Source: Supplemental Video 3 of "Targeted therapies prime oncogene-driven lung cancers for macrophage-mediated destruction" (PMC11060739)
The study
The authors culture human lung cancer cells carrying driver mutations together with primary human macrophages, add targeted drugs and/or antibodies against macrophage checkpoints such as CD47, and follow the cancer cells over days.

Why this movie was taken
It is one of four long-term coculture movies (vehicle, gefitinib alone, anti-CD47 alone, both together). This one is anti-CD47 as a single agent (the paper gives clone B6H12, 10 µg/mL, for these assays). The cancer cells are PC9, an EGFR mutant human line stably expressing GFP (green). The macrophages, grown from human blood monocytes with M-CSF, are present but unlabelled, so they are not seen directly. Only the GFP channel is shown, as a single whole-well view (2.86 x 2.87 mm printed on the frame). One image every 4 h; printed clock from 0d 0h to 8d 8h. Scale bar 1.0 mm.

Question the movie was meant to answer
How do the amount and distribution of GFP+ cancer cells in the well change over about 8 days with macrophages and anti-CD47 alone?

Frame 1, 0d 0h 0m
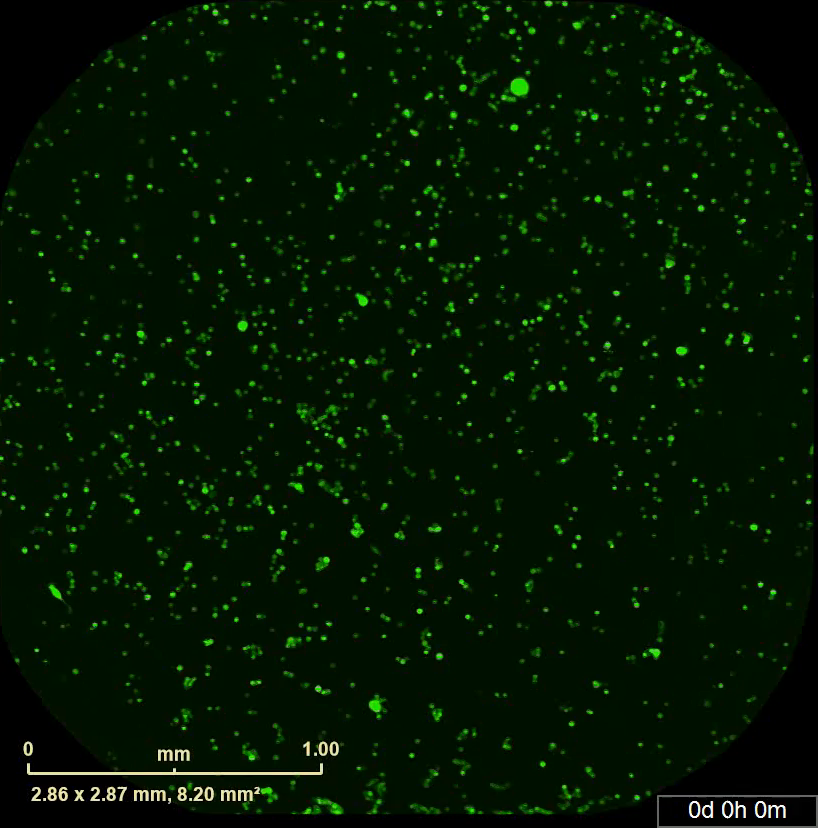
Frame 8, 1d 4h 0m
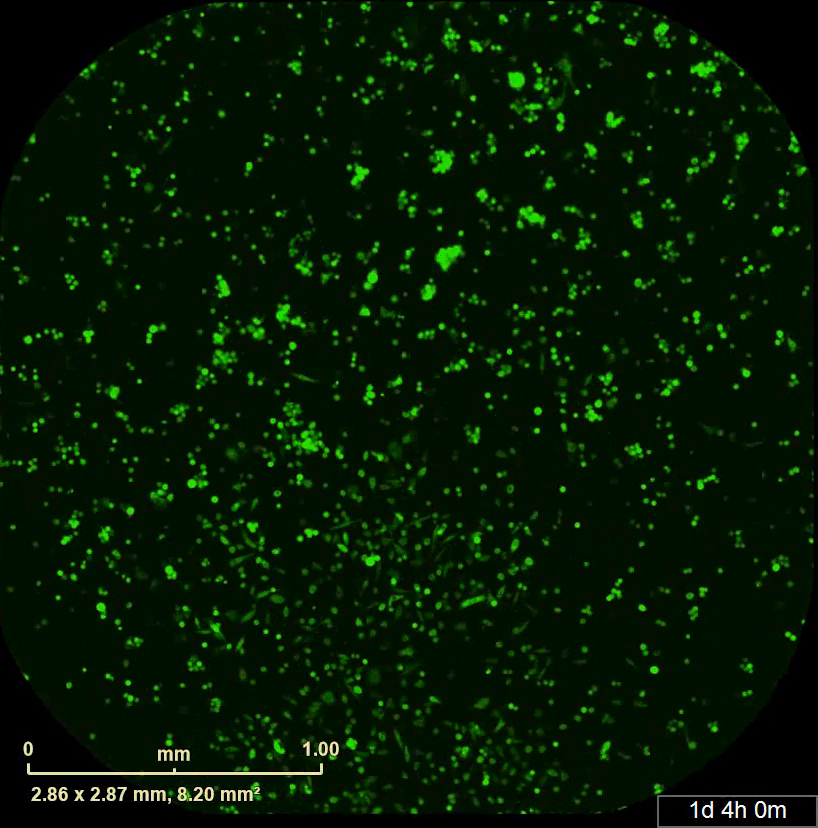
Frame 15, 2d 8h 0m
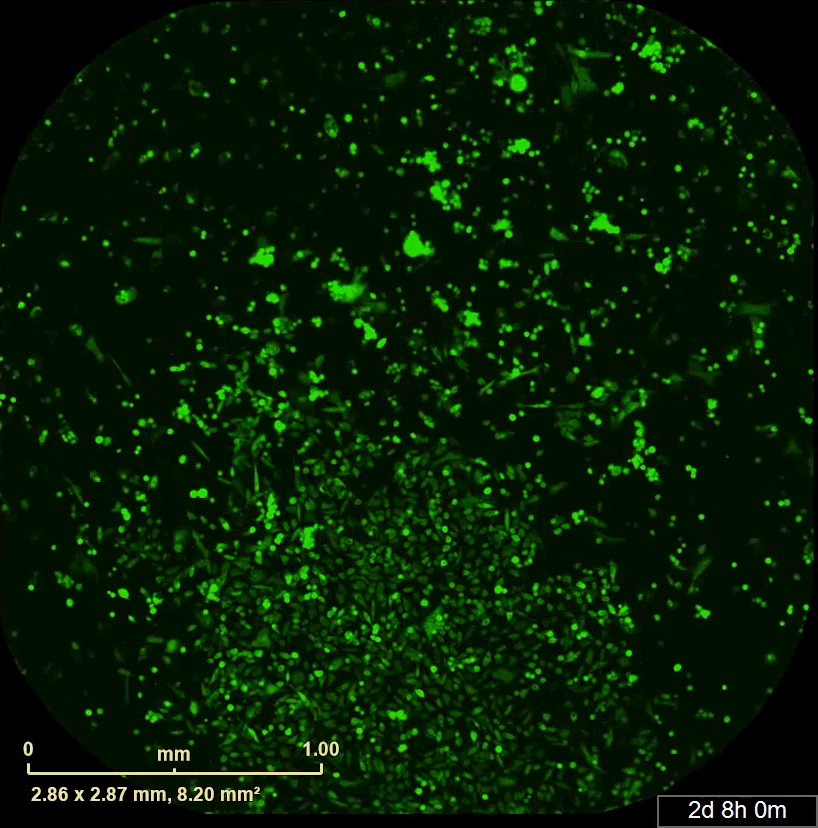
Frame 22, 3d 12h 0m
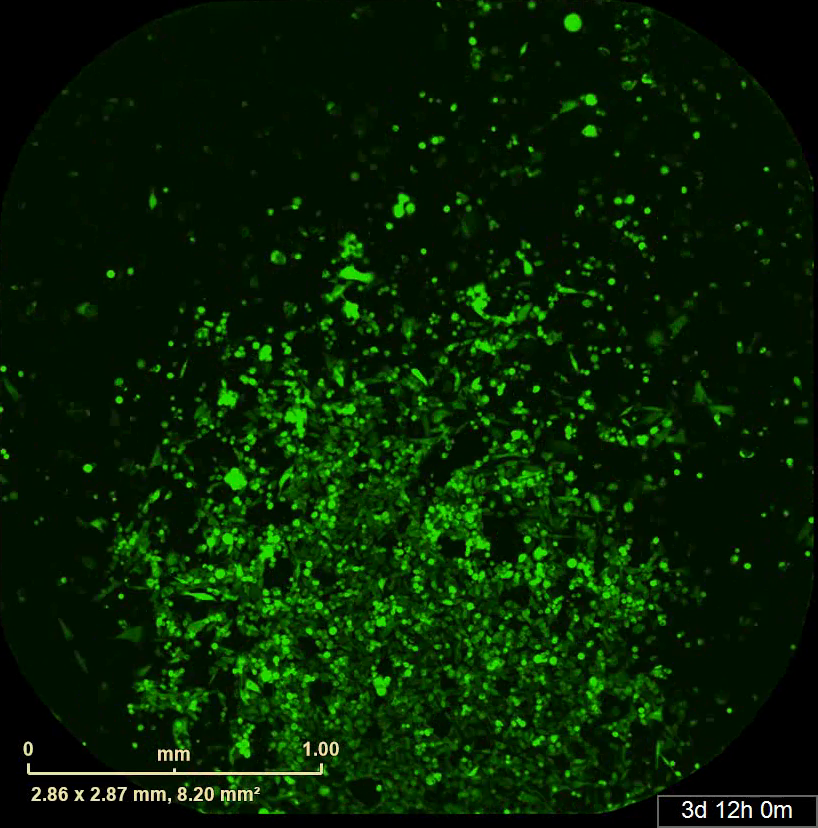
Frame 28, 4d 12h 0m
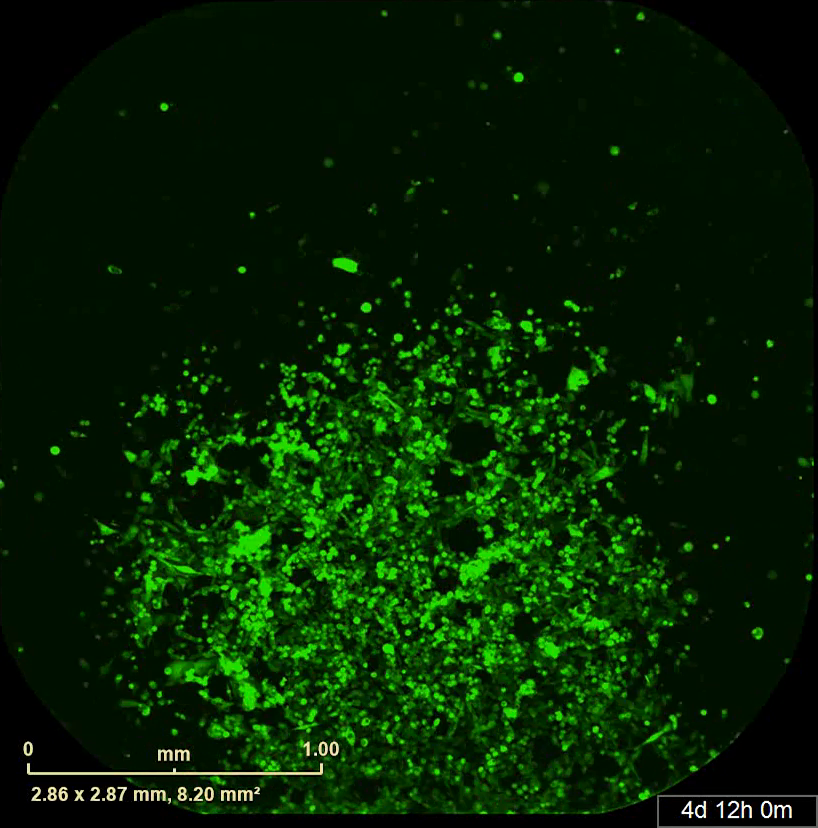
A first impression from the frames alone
Fast clumping and failure to spread before any visible clearance. Frames: scattered singles become grape-like groups by about 8-20 h while many cells stay round. The earlier notes report much weaker clumping in the vehicle and gefitinib wells. Established: PC9 doubling takes roughly a day, so division alone is too slow. Inference: macrophages freed from the CD47 brake may hold and gather several targets before digesting them, or the bivalent antibody may crosslink or alter adhesion of the cancer cells. This would be an early antibody effect separate from removal, which becomes obvious only after about 2 days.

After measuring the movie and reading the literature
Anti-CD47 well: cancer cells stay round, clumped
In one filmed well with macrophages and an anti-CD47 antibody, many lung cancer cells stayed round in growing grape-like clumps during the first day; a second antibody well showed the same lack of spreading with weaker clumping, while in two wells without antibody early small clumps broke up and the cells flattened.

What cannot be settled comes first. Macrophages are unlabelled, no anti-CD47 well without macrophages was filmed, and there is one well per condition at 4 h steps. Cause is therefore untested.

The clumps are real. In the anti-CD47 well, scattered round cells gather into grape-like groups over the first day. The share of GFP area in objects of six or more cell areas rises from 0.05 to 0.19 at 16 h and 0.27 at 24 h; random placement gives almost none. Vehicle and gefitinib wells reach nearly the same level at 8 h, but their clumps disperse as cells flatten. The first reader's 'fast' is misleading: this well separates from both controls only from 16 h, by clumps that persist and grow.

The repeat is partial. In the other antibody well, anti-CD47 plus gefitinib, clumps are visible and exceed controls in density-matched tiles (0.16 and 0.15 against 0.03-0.07), yet whole-well intervals overlap the controls. Lack of spreading repeats better: 8-11% elongated objects in 2 of 2 antibody wells, 17-20% in 2 of 2 without. That measure was not density-matched.

One patch inside the antibody well is a useful control. It already spreads at 8 h (18% of 97 objects elongated, against 7% of 318 in the upper well) and holds no large clumps at 16 h. Antibody in the medium is thus not sufficient everywhere. A patch poor in active macrophages would explain this, but the patch also started less dense, was chosen afterwards, and the same region of the combination well spreads somewhat more too. A dexamethasone well in Supplemental Figure 2, with macrophages and antibody, is an even lawn, late in time. Published B6H12 data show less aggregation than CC2C6 in T-ALL cells and no haemagglutination. I favour macrophage holding at about 55%; crosslinking by antibody is not excluded. Tile movement does not help, as vehicle overlaps.

Clumping as an effect separate from removal is not supported. GFP mass in the combination well falls from 16 h while clumps are present, the upper anti-CD47 well lags its patch in growth, and the paper measures engulfment within 2 h.

The paper reports late foci and GFP area, not early clumping, in the passages and figures opened. Because area is the read-out, round clumped cells could lower the early curve without death; this is inference. I judge it a new case of a known kind. It needs labelled macrophages, antibody-only, Fab and Fc-silent wells, and replicates.

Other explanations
1) Bivalent B6H12 crosslinks cancer cells without macrophages (about 15%). For: both antibody wells. Against: clumps in the patch disperse by 16 h; dexamethasone lawn; PMC5945676 reports considerable T-ALL cell aggregation with CC2C6 compared with B6H12, and no haemagglutination with B6H12. Not excluded for PC9, since no antibody-only well was filmed. 
2) Antibody directly blocks spreading through CD47 signalling or integrins (about 10%). For: low elongation in 2 of 2 antibody wells. Against: the patch spreads; PMC4891109 found no B6H12 effect on the shape of differentiated MDA-MB-231 cells. 
3) Macrophage factors or sublethal injury round the cells, and round cells stick passively (about 12%). Fits everything seen; not separable here. 
4) Seeding, position in the well, or chance well difference (about 8%). Density-matched tiles keep the clumping difference, but spreading was not density-matched and there is one well per condition. 
5) Bright round cells merging at threshold inflate the measure: true in part, but clumps are plain by eye.

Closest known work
Nearest opened: PMC5945676 (passages). Same: a CD47 antibody linked to cell aggregation. Differs: mainly clone CC2C6, T-ALL suspension cells, no macrophages in that assay; B6H12 gave less aggregation. Left as new: in macrophage coculture with B6H12, adherent PC9 cells stay round and clump in one well, with a patch that escapes.
PMC4891109 (opened, passages): B6H12 leaves differentiated MDA-MB-231 morphology unchanged and reduces mammosphere size; no macrophages.
PMC9026896 (opened, passages): CD47 disruption plus opsonizing antibody, rounded phagocytic macrophages in B16F10; cites by title a paper on cooperative phagocytosis that I did not find or read.
PMC4622648 (not opened; abstract only): daratumumab makes single macrophages engulf several tumour cells in sequence.
PMC4694832 (not opened; title and abstract opening): M2a macrophages disperse carcinoma aggregates, the opposite direction.
Eight title/abstract searches are too few to claim absence from the literature.

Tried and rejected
Spot linking as clump measure: failed on clumps plain by eye because peaks merge; not counted as a negative. Frame-to-frame tile correlation: shifts of about 4-11 px in anti-CD47, 2.6-6.7 in combination, 1.4-3.6 in gefitinib, but 2.4-9.7 in vehicle; since vehicle overlaps, this gives no support for macrophages dragging cells. Seeding density as cause of clumping: disfavoured by density-matched tiles, not tested for spreading. Division as cause: unlikely in the combination well, where clumps form while GFP mass is flat and object number falls. Rejected wording: 'fast' (8 h equal in all wells), 'before any clearance' and 'separate from removal' (mass in the combination well falls from 16 h).

